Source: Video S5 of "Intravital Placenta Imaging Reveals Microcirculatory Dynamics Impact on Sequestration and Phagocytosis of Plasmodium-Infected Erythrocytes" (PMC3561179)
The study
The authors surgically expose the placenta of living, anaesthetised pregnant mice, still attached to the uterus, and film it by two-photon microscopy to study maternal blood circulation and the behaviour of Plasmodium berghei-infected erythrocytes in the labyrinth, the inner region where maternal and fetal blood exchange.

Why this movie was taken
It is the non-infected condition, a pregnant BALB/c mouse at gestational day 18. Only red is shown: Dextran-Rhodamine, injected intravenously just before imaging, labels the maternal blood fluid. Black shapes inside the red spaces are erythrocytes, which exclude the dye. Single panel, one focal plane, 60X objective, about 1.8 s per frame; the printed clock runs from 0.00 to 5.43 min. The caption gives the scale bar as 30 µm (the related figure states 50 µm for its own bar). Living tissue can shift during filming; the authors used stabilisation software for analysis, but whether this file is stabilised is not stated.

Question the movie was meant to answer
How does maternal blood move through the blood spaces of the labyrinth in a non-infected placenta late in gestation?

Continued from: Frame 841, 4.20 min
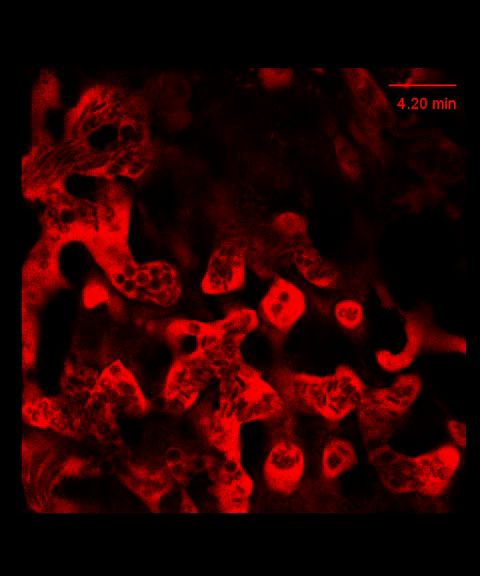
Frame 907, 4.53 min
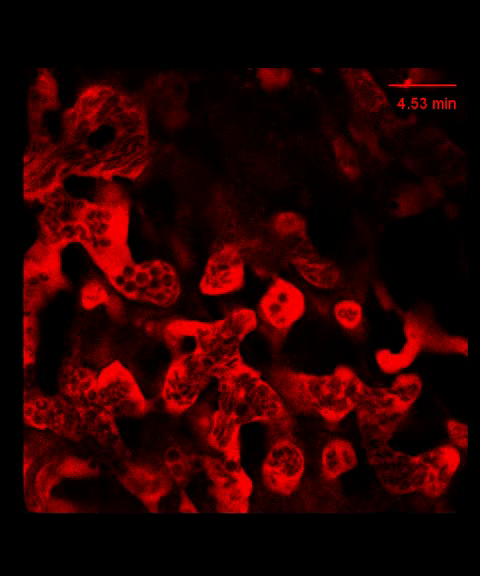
Maternal blood reaches a small pocket that had held only plasma, just below the neck of the blunt-ended space: faint erythrocyte profiles appear in it from about 4.47 min. This pocket is therefore connected to the cell-carrying circulation, though earlier it received plasma without visible cells. Its inlet is not in this plane.

In the central branched space, streaked erythrocytes give way to more distinct round outlines around the junction at 4.47 min and blurred, longer ones at 4.53 min. The cells differ completely in each successive scan, so the branch did not stall; outline shape may depend on cell tilt and local speed as well as on overall flow. Erythrocytes also enter the right-hand limb, mostly replacing its plasma pocket by 4.53 min, while the upper-left arm stays plasma-rich, again fitting uneven partitioning. The oval limb keeps turning over, and the oval space at lower right fills with cells too.

Erythrocytes crowd the mouth above the blunt-ended space from about 4.29 min, many as bars, with rounder outlines at 4.47-4.50 min, but the cluster beyond does not move. In the peaked space, cells draw back from the tip and gather lower down. The upper-left loop continues in rapid turnover. The angular space keeps its pair.

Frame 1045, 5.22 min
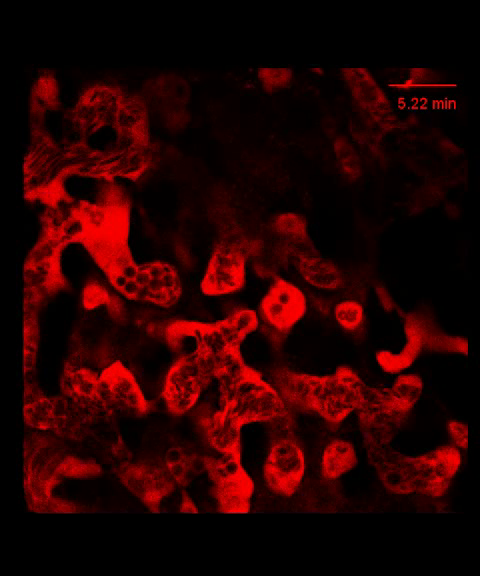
Maternal blood keeps dividing unevenly in this uninfected labyrinth: through-flowing spaces repeatedly exchange cells and plasma, while some side spaces hold the same cells for over five minutes. The mouth above the blunt-ended space empties again, its erythrocytes drawing back toward the junction from about 4.56 min and leaving mostly plasma by 4.80 min. The cluster beyond keeps its packing; the angular space's pair also persists.

The small, formerly plasma-only pocket below the blunt-ended space's neck now clearly holds erythrocytes, including a disc with a pale centre at 4.80-4.92 min, and is nearly cell-free again by 5.22 min. So it is exchanged, but only intermittently.

In the central branched space, streaks and plasma lanes run through the lower part at 4.62-4.74 min. Plasma then opens in the upper arm at 5.10 min, and erythrocytes refill it by 5.22 min, again as an alternating batch.

At lower left, one elongated profile, probably an edge-on disc, lies below the peaked space's tip at 4.56-4.62 min and again, probably the same cell, from about 4.71 to 5.04 min. It changes its angle by a large amount as it lingers, so it tumbles slowly in plasma that is barely exchanged, while round cells stay packed below. The upper-left loop replaces its cells at every scan throughout.

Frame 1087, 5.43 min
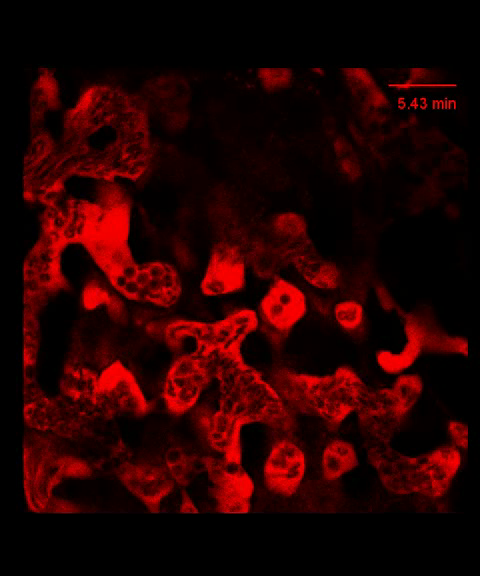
Maternal blood ends the recording still moving in uneven batches, now sending erythrocytes into a mostly plasma-filled arm of the central branched space. A single dark bar enters the upper-left arm by 5.28 min, a short file follows by 5.34 min, and elongated cells line it by 5.43 min. The same arm was crowded during the slow, plugged phase at 1.2-2.0 min. Cell partitioning at this junction therefore shifts with flow rather than being fixed by geometry.

Streaks sweep the lower limb at 5.28 min, then shorter crowded outlines return and cell patterns at the junction become partly matchable between scans, so flow there probably slows somewhat. The oval space above the branch drains to plasma and nearly pauses, leaving a cell or two in one corner. The peaked space keeps a plasma tip above erythrocytes packed at its base, beside its full neighbour.

Erythrocytes regather at the junction edge of the mouth above the blunt-ended space, and a faint profile reappears in its neck, but most of the mouth stays plasma and the cluster holds, as do the angular space's two cells. Without infection, then, vigorous fluctuating flow coexists with pockets exchanging almost no cells for over five minutes; a contribution from anaesthesia or surgery can't be excluded.

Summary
The labyrinth carries maternal blood through irregular spaces, known from other work to be lined by fetal trophoblast rather than endothelium [PMC8301892]. Rhodamine-dextran fills the plasma, so dye-excluding cells report flow. From the start, flow differed sharply between neighbours: the upper-left loop replaced its cells between every pair of scans, while the blunt-ended and angular spaces kept theirs.

The central branched space alternated between cell-rich and plasma-rich states. Its one sustained slow phase came at about 1.2-1.8 min, when a dense cell mass lay in its lower limb above a constriction and the compartment beyond turned to plasma. Flow recovered as the mass cleared at 1.83-1.86 min. The oval limb off the same junction packed with cells and stood nearly still from about 1.65 to 3.93 min, then refilled with moving blood by 4.02 min. An oval space at lower right was paused until about 0.63 min.

Cells repeatedly entered and left the peaked side pocket, and gathered and withdrew at the blunt-ended cluster's mouth, at first about every 45-50 seconds. A tiny plasma-only pocket received cells from 4.47 min. The cluster largely kept its packing and the angular space held its pair throughout.

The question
Maternal blood moves unevenly in both space and time. Open paths carry fluctuating batches of cells and plasma, some spaces switch between stasis and flow over tens of seconds to minutes, and a few hold the same cells for over five minutes. Near-stasis therefore doesn't require infection.

The movie answers partly. The frames at 0.00, 2.40 and 5.43 min contrast streaked channels with the persistent cluster and pair; 1.44 and 1.92 min show the plugged and released limb; 3.18 and 4.20 min show the stalled and reopened one. At 1.8 s per scan, speed and net direction can't be measured in fast channels, and rounder outlines alone don't show slowing. One plane can hide inlets and outlets. With one animal and no infected comparison here, typical behaviour and effects of anaesthesia or surgery remain unknown.

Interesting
1. The cells that stay put are solid dark discs, whereas many single erythrocytes drifting nearby show pale centres. Larger dark cells also creep through the upper-left loop, one advancing only about two of its diameters in 18 seconds at 3.33-3.63 min. The lingering cells might be leukocytes, rounded erythrocytes or stacks seen end-on. I'm sure of the persistence and appearance, not the identity. Leukocyte and erythrocyte labels with z-stacks would separate these.

2. The lower limb of the central branch may be intermittently plugged. A dark cell sits in its constriction from 0.24 min, leaves at about 1.35 min as a clump lodges just above, and a similar one is there from 1.98 min to the end. Since the spot is clear plasma at 1.44-1.80 min, this is not a fixed trophoblast post. In brain capillaries, adherent neutrophils are one proposed cause of longer stalls [PMC10495839]; here the plug and slow flow coincide, but cause is unproved. Faster imaging of this limb with a leukocyte label would test it.

3. The oval limb stayed packed and nearly still for over two minutes directly beside through-flow, then recovered within seconds. Falling local pressure, crowding or trophoblast movement outside the plane could each explain it. I'm fairly sure of the pause, because the same cells can be followed; a small focal change may have added to the dimming. Volumetric imaging with labelled trophoblast would show what opened it.

